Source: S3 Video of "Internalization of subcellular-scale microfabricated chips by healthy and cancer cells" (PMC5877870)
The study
The authors make micron-scale silicon-based tags (aluminium coils encased in silicon oxide, about 1.5 µm thick, four lateral sizes) as test structures for future wireless cell sensors. They add them, without any delivery treatment, to cultured cancer cells and normal fibroblasts, and film how cells and tags behave together.

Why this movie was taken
It is the fluorescence counterpart of bright-field movies of the same cell type. The cells are live B16-F10 mouse melanoma cells in a glass-bottomed chamber, incubated with tags; the tag followed is 9 × 15 µm. Spinning-disk confocal microscope, one panel. Green: DiO, which labels the cells' membranes and other lipid structures. Red/orange: presumably DiD, used to stain the tags' oxide coating (colour assignment inferred from the methods). 20 frames; the small printed clock starts at 0:00:00 and appears to end at 8:19:42 (h:min:s, hard to read). Scale bar appears to read 5 µm.

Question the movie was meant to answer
Where is the tag relative to the labelled cells over time, and do its position, its orientation or the cells' shape change?

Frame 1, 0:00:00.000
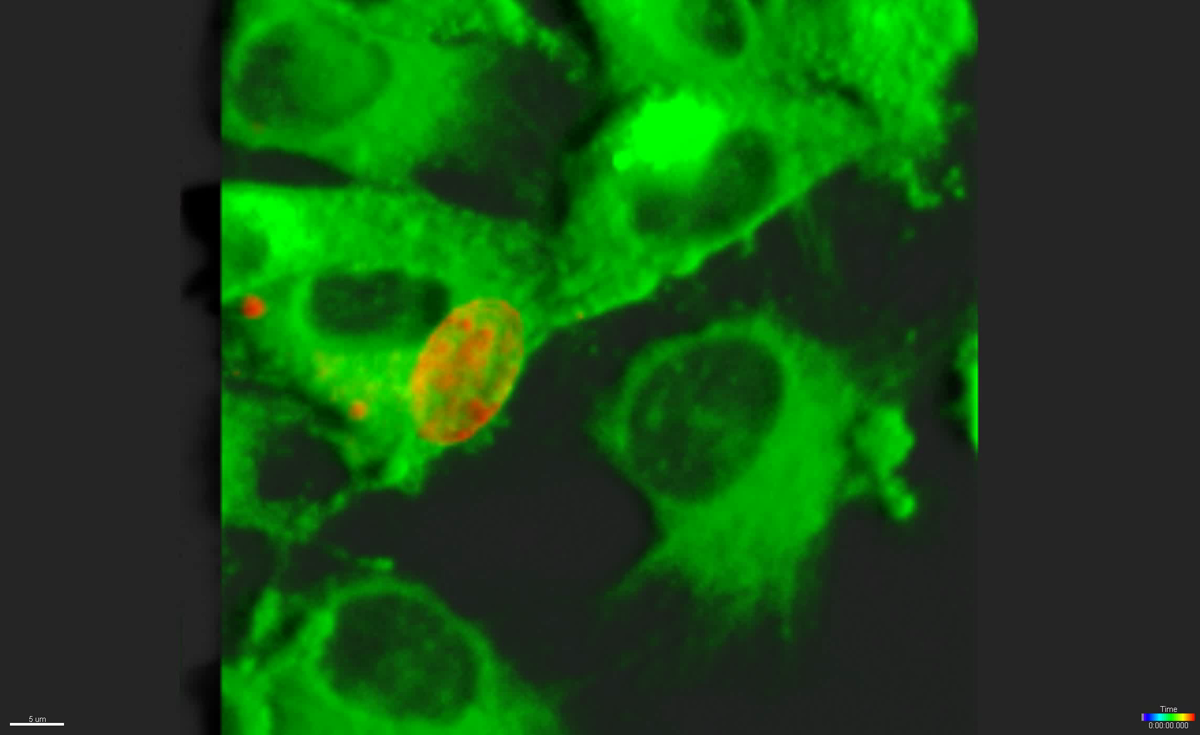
These B16-F10 melanoma cells are adherent and migratory, held to the glass and to one another while actin-driven edges extend and withdraw. DiO, a lipophilic dye, marks their plasma membranes and, probably through membrane traffic, their internal membranes too, so nuclei stand out as dim ovals in labelled cytoplasm. One cell carries an intense patch beside its nucleus, probably endosomes or Golgi-region membrane that has gathered dye, though a dye aggregate is possible. The cells look spread and intact, some in contact and others bordering bare glass, where fine membrane strands could be retraction fibres or filopodia.

The tag, presumably stained with DiD, lies over the margin of one cell, close to its nucleus and about as large as it. A cell could take in so large an object only by wrapping it in a great deal of membrane, as in phagocytosis or macropinocytosis; otherwise the tag may simply adhere to the surface. DiO signal overlaps the tag, which fits membrane above, below or around it. The cells cast shadows, so this is probably a shaded projection of an image stack, and it cannot settle inside versus outside.

A cluster of faint mixed-dye puncta already lies between the tag and this cell's nucleus, and no other cell shows one. It is probably vesicles holding dye shed from the tag, so contact with the tag began before filming. The test is whether the tag travels and turns with this cell as it moves.

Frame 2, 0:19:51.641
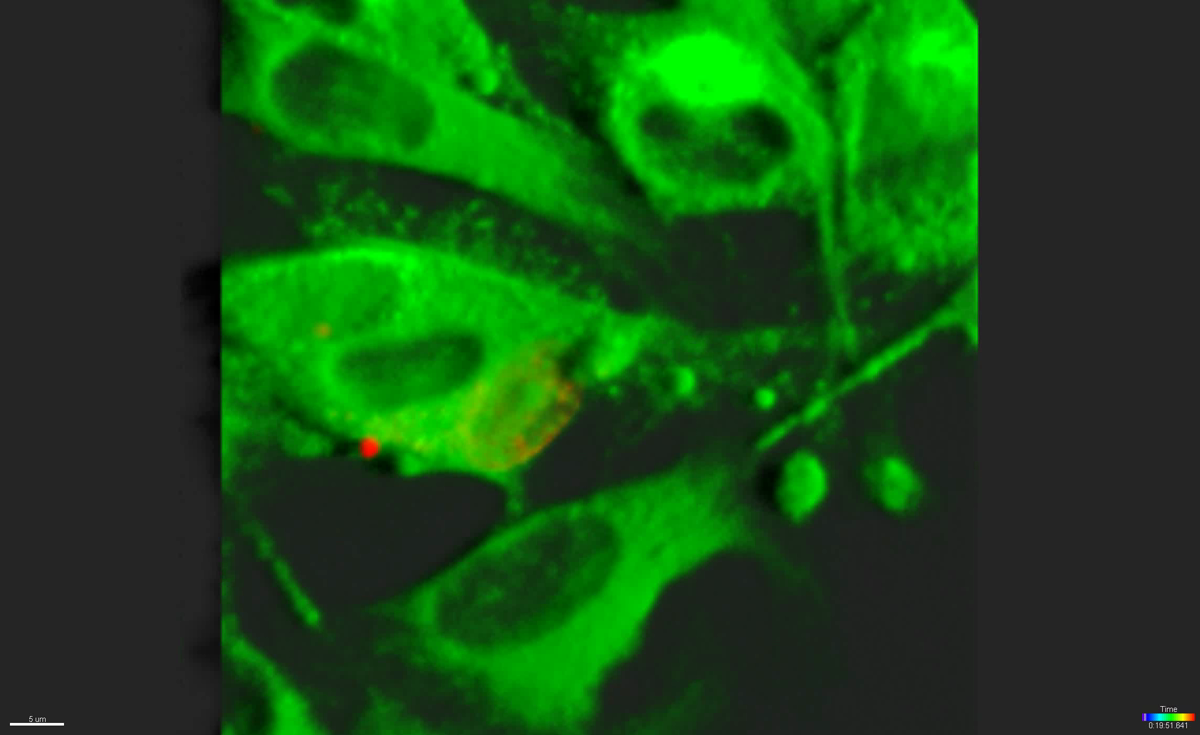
The melanoma cells are actively migrating and rearranging their contacts. The tag-bearing cell has drawn away from its upper neighbours, and the tag has moved about 6 µm in the same general direction as its nucleus, staying beside it. A faint DiD-like spot under an upper neighbour shifted only about half a micrometre, so this is not stage drift. The tag is mechanically coupled to this cell, though carried cargo and firm surface attachment would look alike.

The tag has turned modestly relative to the nucleus, so it is not rigidly fixed to it. Its DiD-like signal has roughly halved and DiO is a little stronger across it, while a nearby DiD-like spot stays intense, arguing against general bleaching. In a stack projection the likeliest reason is that more labelled membrane now lies over it, although part of it could have left the imaged depth.

The mixed-dye puncta keep their place between nucleus and tag. A second dim oval now lies beside this nucleus within the same outline, so another cell may already overlap the tag-bearing one.

DiO-positive specks and strands in the newly opened gaps are probably membrane and retraction fibres left as actomyosin contraction pulled the edges back. The cell now below the tag may be the former right-hand neighbour, but the interval is too long to be sure.

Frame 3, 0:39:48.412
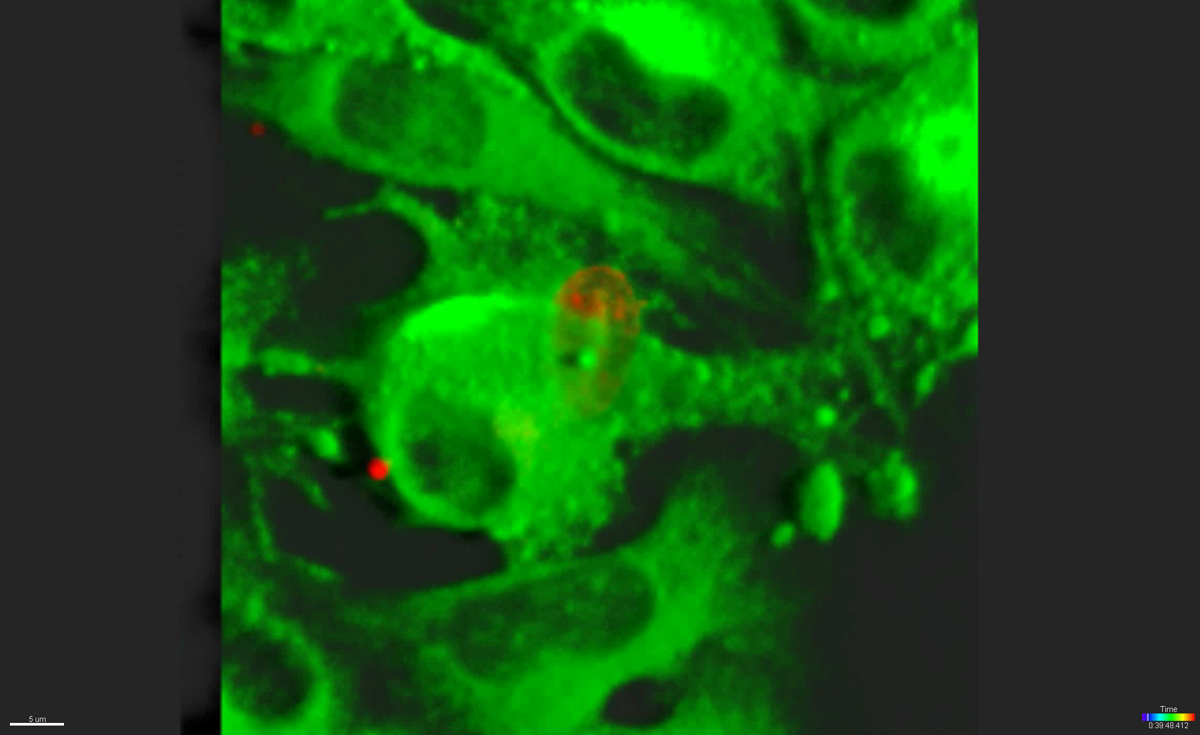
The tag-bearing melanoma cell has probably pulled in its left side and gathered into a compact, thicker body. Its left margin is now smooth and strongly DiO-labelled, with strands trailing into the vacated area like retraction fibres, while the opposite side remains broad and granular. Actomyosin contraction with loss of adhesions would produce this; the nucleus is still a distinct oval, so mitotic rounding is unlikely. The second dim oval seen there 20 minutes earlier is no longer distinct, so an overlapping cell moving over or under the body could account for part of the change.

The tag moved about 9 µm and the nucleus about 8 µm, at roughly right angles to each other, widening their separation from about 10–11 to 16–17 µm, and the tag has turned nearly upright. Any coupling is therefore loose, as expected for cargo shifted by cytoplasmic flow or a tag riding the cortex. The tag now straddles the upper margin: its DiD-like signal is strong at the outer end, and labelled cytoplasm dims the inner end. The signal recovers where the tag emerges from the cell, so the earlier weakness was probably covering rather than dye loss. Partial wrapping and surface attachment both remain possible.

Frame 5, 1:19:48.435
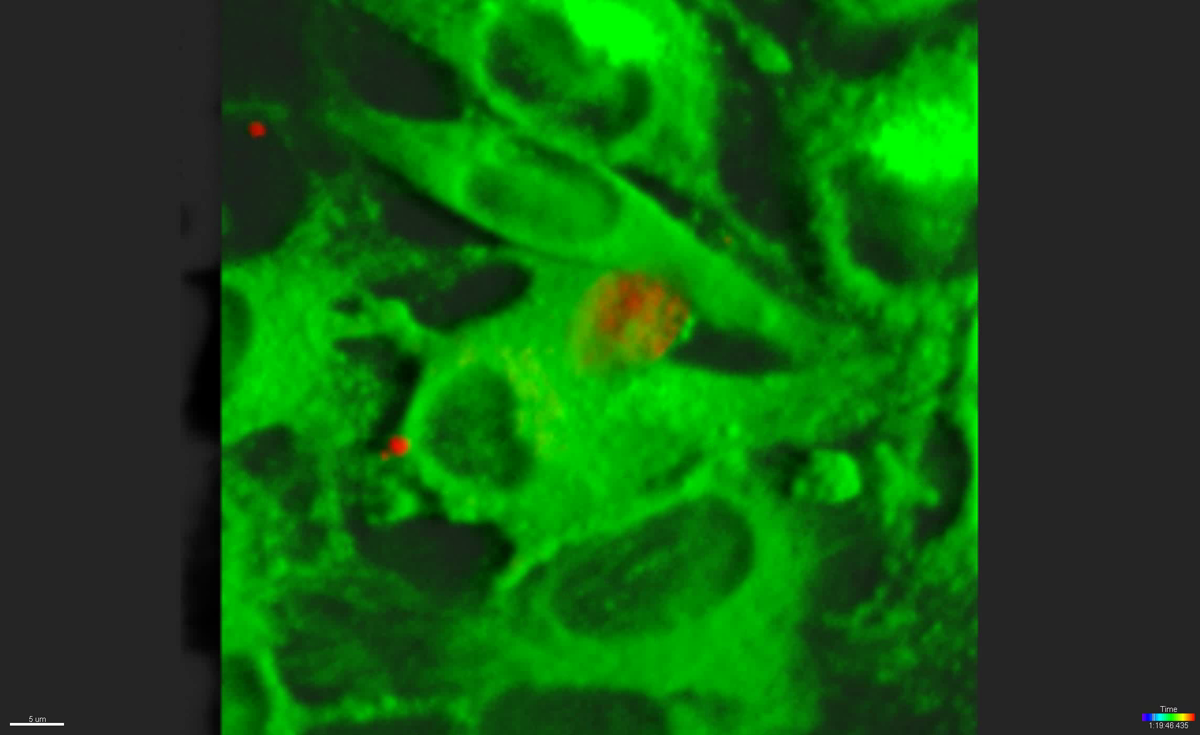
The tag-bearing melanoma cell has relaxed from its compact shape and respread, probably by renewed actin-driven protrusion. The intense DiO rim on its upper left is gone, and labelled cytoplasm extends toward the tag and away past the lower neighbour. The upper neighbour has become spindle-shaped and moved its nucleus about 14 µm to press along the tag side, while the lower neighbour also closed in, narrowing the gaps.

The tag and nucleus each shifted only 3–4 µm in similar directions, keeping about 17 µm apart, so their earlier separation did not continue. The tag's inner half first disappeared into strong DiO signal, leaving the outer half exposed; now DiO borders it on all sides except one notch of bare glass. Its visible outline is shorter and rounder, suggesting tilt or partial covering. This fits progressive wrapping, but cells closing around or beneath a surface-held tag would look similar.

Mixed-dye puncta persist beside the nucleus, probably endosomes or lysosomes carrying shed DiD.

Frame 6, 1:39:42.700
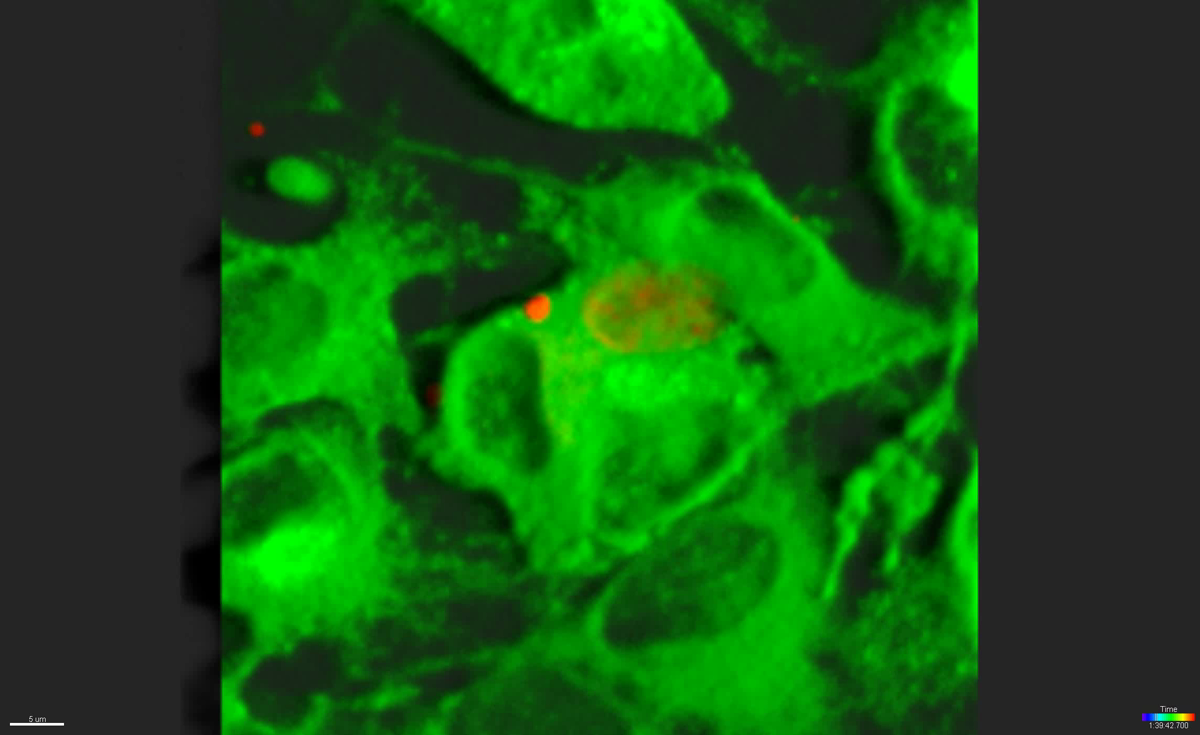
The upper neighbour has apparently migrated along its own axis: its nucleus advanced about 20 µm in 20 minutes (roughly 1 µm/min), its front broadened, and a thin DiO-labelled tail, probably a retraction fibre, trails behind. The tag did not follow. It shifted only about 2 µm and stayed roughly 17 µm from the nucleus of its own cell, which moved about 3 µm and elongated. An isolated DiD-like spot on the glass stayed put, so drift is negligible. This favours attachment to, or uptake by, the original cell over cargo of the neighbour.

The tag's long axis now lies roughly horizontal, and its outline has lengthened to about 13 × 8 µm, near its nominal face, so the earlier shortening was probably tilt or partial covering. DiO mixes more evenly across it and the bare notch has shrunk to a slit, compatible with wrapping but also with membrane closing around or beneath it. A dim oval below the tag may be another nucleus, leaving ownership of that cytoplasm uncertain, but the mixed-dye puncta still lie beside the original nucleus.

The large cell above has lost its nuclear oval and intense patch and shows only small DiO-excluding bodies, perhaps because it has entered mitosis.

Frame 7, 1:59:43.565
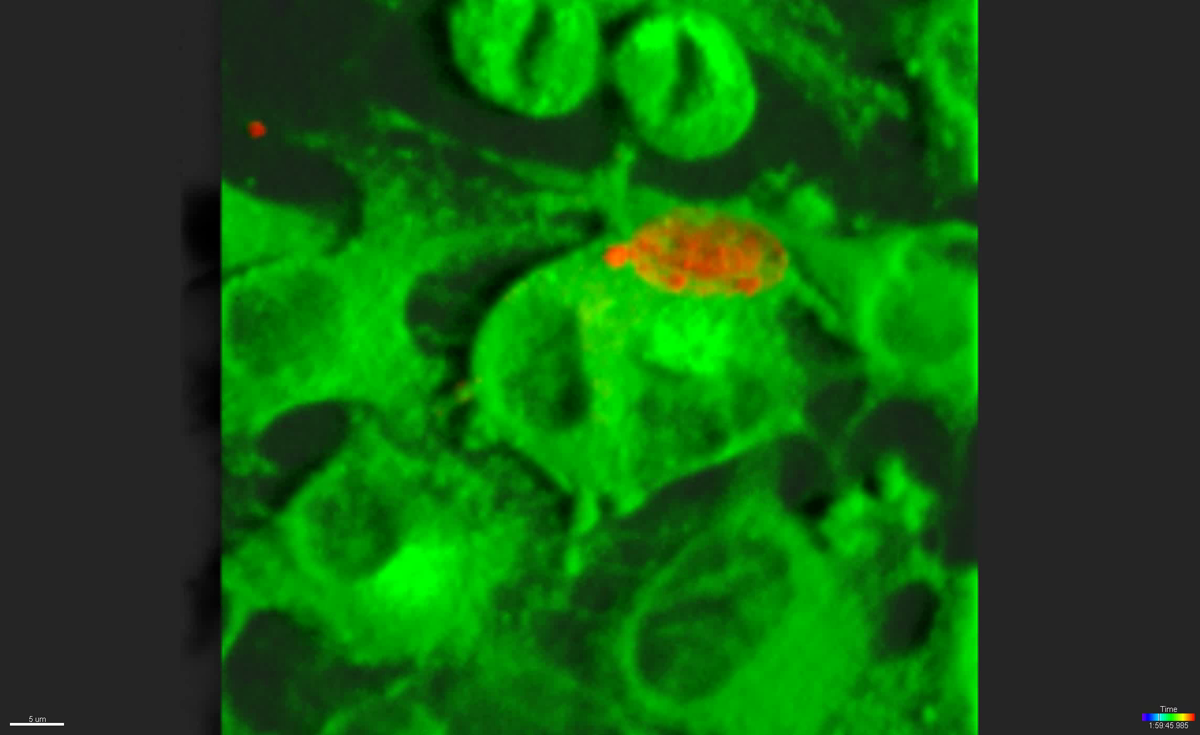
The upper neighbour has migrated out from over the tag, its nucleus probably now some 17 µm away, leaving a thin trailing strand. The tag instead moved about 7 µm with the original cell, in the same direction as that cell's nucleus (about 5 µm), while the isolated spot on the glass stayed put. This strengthens coupling to the original cell over the upper neighbour. It does not separate the original nucleus from the second dim oval, which shifted the same way together with an intense DiO patch lying between it and the tag. The tag kept its near-horizontal orientation, but its DiD-like signal is clearer, so some earlier DiO mixing probably came from the neighbour's overlap. A DiD-like spot from the same margin now touches the tag's end; inside versus outside remains open.

The carrier has compacted, leaving a short tail below. The second dim oval lies inside the same contour, suggesting a binucleate cell or two tightly overlapping cells.

Above, two rounded cells with parallel DiO-excluding bars look like telophase daughters, probably of the large cell that had lost its nuclear oval there, though the separation itself fell between frames.

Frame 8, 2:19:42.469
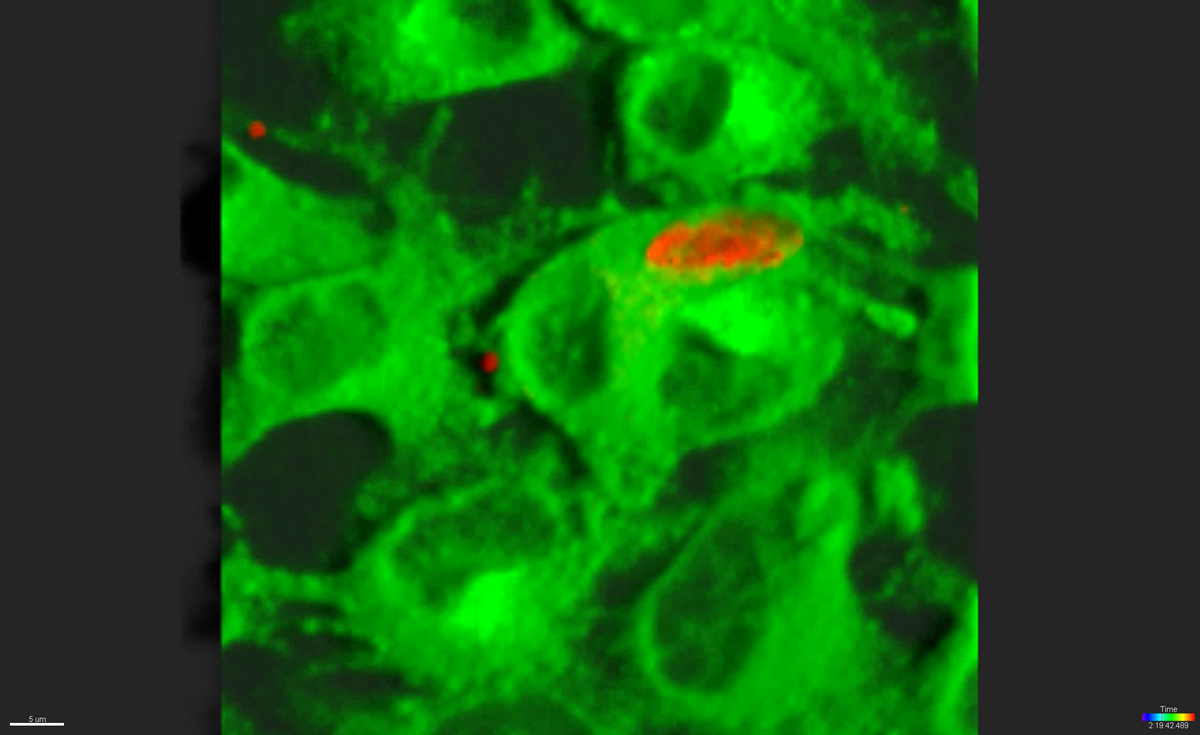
The two upper cells are leaving mitosis: each has flattened, and a rounded nucleus has replaced the DiO-excluding bar. The right one also shows an intense patch beside its nucleus, probably regathered Golgi or endosomal membrane. This supports the telophase reading and fits nuclear reassembly and readhesion within 20 minutes.

The carrier keeps moving with its cargo. Its left nucleus advanced about 3 µm and the tag about 2 µm in a similar direction, while the isolated spot on the glass stayed put. Two clear nuclei now flank cytoplasm with mixed-dye puncta, and no membrane shows between them. That fits a binucleate cell, but a projected view can hide the border of two overlapping cells, so the question stays open. The puncta hug the left nucleus, while the intense DiO patch sits beside the right one.

The tag kept its length but appears narrower, about 6 µm, and has turned slightly, suggesting a roll about its long axis or partial covering. A smooth DiO-labelled margin now arches past its outer edge, placing it within the cell's outline. That favours uptake, but a tag lying on top would look the same. The spot at its end is no longer separate.

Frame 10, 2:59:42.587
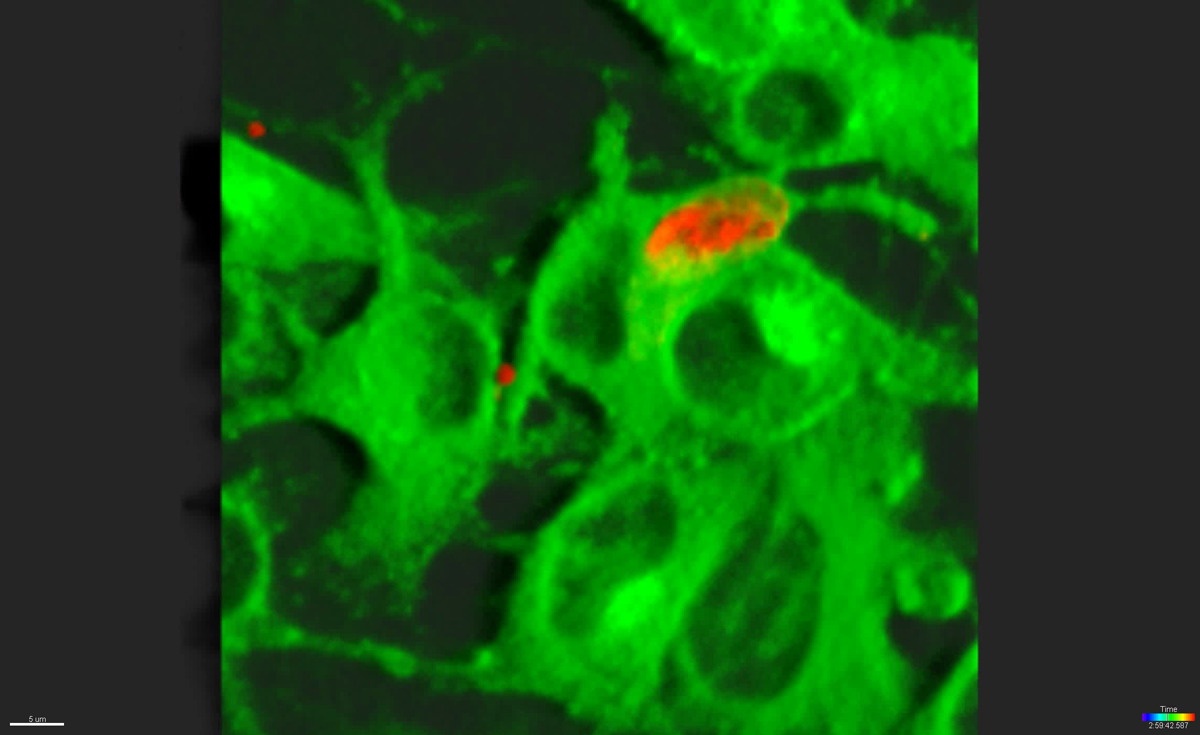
The carrier keeps its cargo while neighbouring cells migrate around it. The two nuclei each moved about 2–3 µm toward the tag, which shifted 1–2 µm the same way and turned some 15°, while the isolated spot on the glass stayed put. That modest turning again fits loose coupling, through cortical or cytoplasmic movement. At 2:40 an intense DiD-like spot stood on the tag's outer half and cast a shadow there, so it lay above the tag; it is no longer distinct at 3:00.

The upper daughter has probably moved its nucleus about 10 µm away, and bare glass has opened beside the tag's outer end, leaving a strand like a retraction fibre. The arching margin noted earlier is now at most a thin DiO-positive rim following the tag's contour. This fits membrane closely wrapped around the tag, but adhesion to the cell's edge would look alike.

The right nucleus is now enclosed by rounded, rimmed cytoplasm and the left lies in a narrower lobe with the mixed-dye puncta, which favours two overlapping cells.

The left and lower neighbours advanced their nuclei roughly 12–13 µm toward the carrier, probably by actin-driven crawling. The left one now pins a DiD-like spot against it.

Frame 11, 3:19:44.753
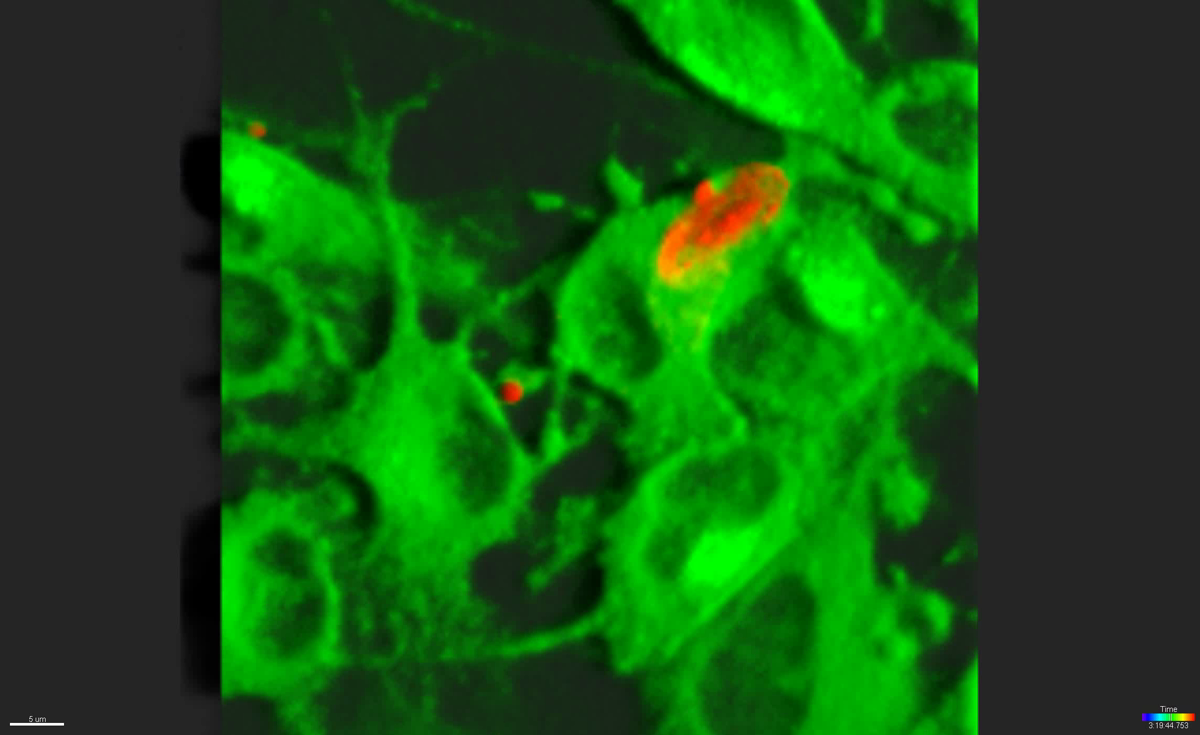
The tag pivots in place while the cells beneath it shear apart. It turns another 20° or so, the same way as before, yet its centre moves less than 1 µm, whereas the left and right nuclei shift about 3 and 4–5 µm, mostly sideways. It is therefore still loosely held, probably turned by local cortical or cytoplasmic movement.

The right lobe has lost its rounded rim and respread over the bare glass beside the tag's outer end. A distinct margin now separates the lower part of this lobe from the left lobe, whose cytoplasm carries the mixed-dye puncta below the tag. This favours two overlapping cells over one binucleate cell, with the left one the likelier carrier, though inside versus outside stays unresolved. A small DiD-like bump on the tag's outer face may be the spot lost from view earlier.

The lower neighbour's nucleus and intense patch advanced together about 10 µm to press beneath the pair. The left neighbour's nucleus slid about 10 µm past the DiD-like spot, which shifted only 1–2 µm, so it was not firmly carried.

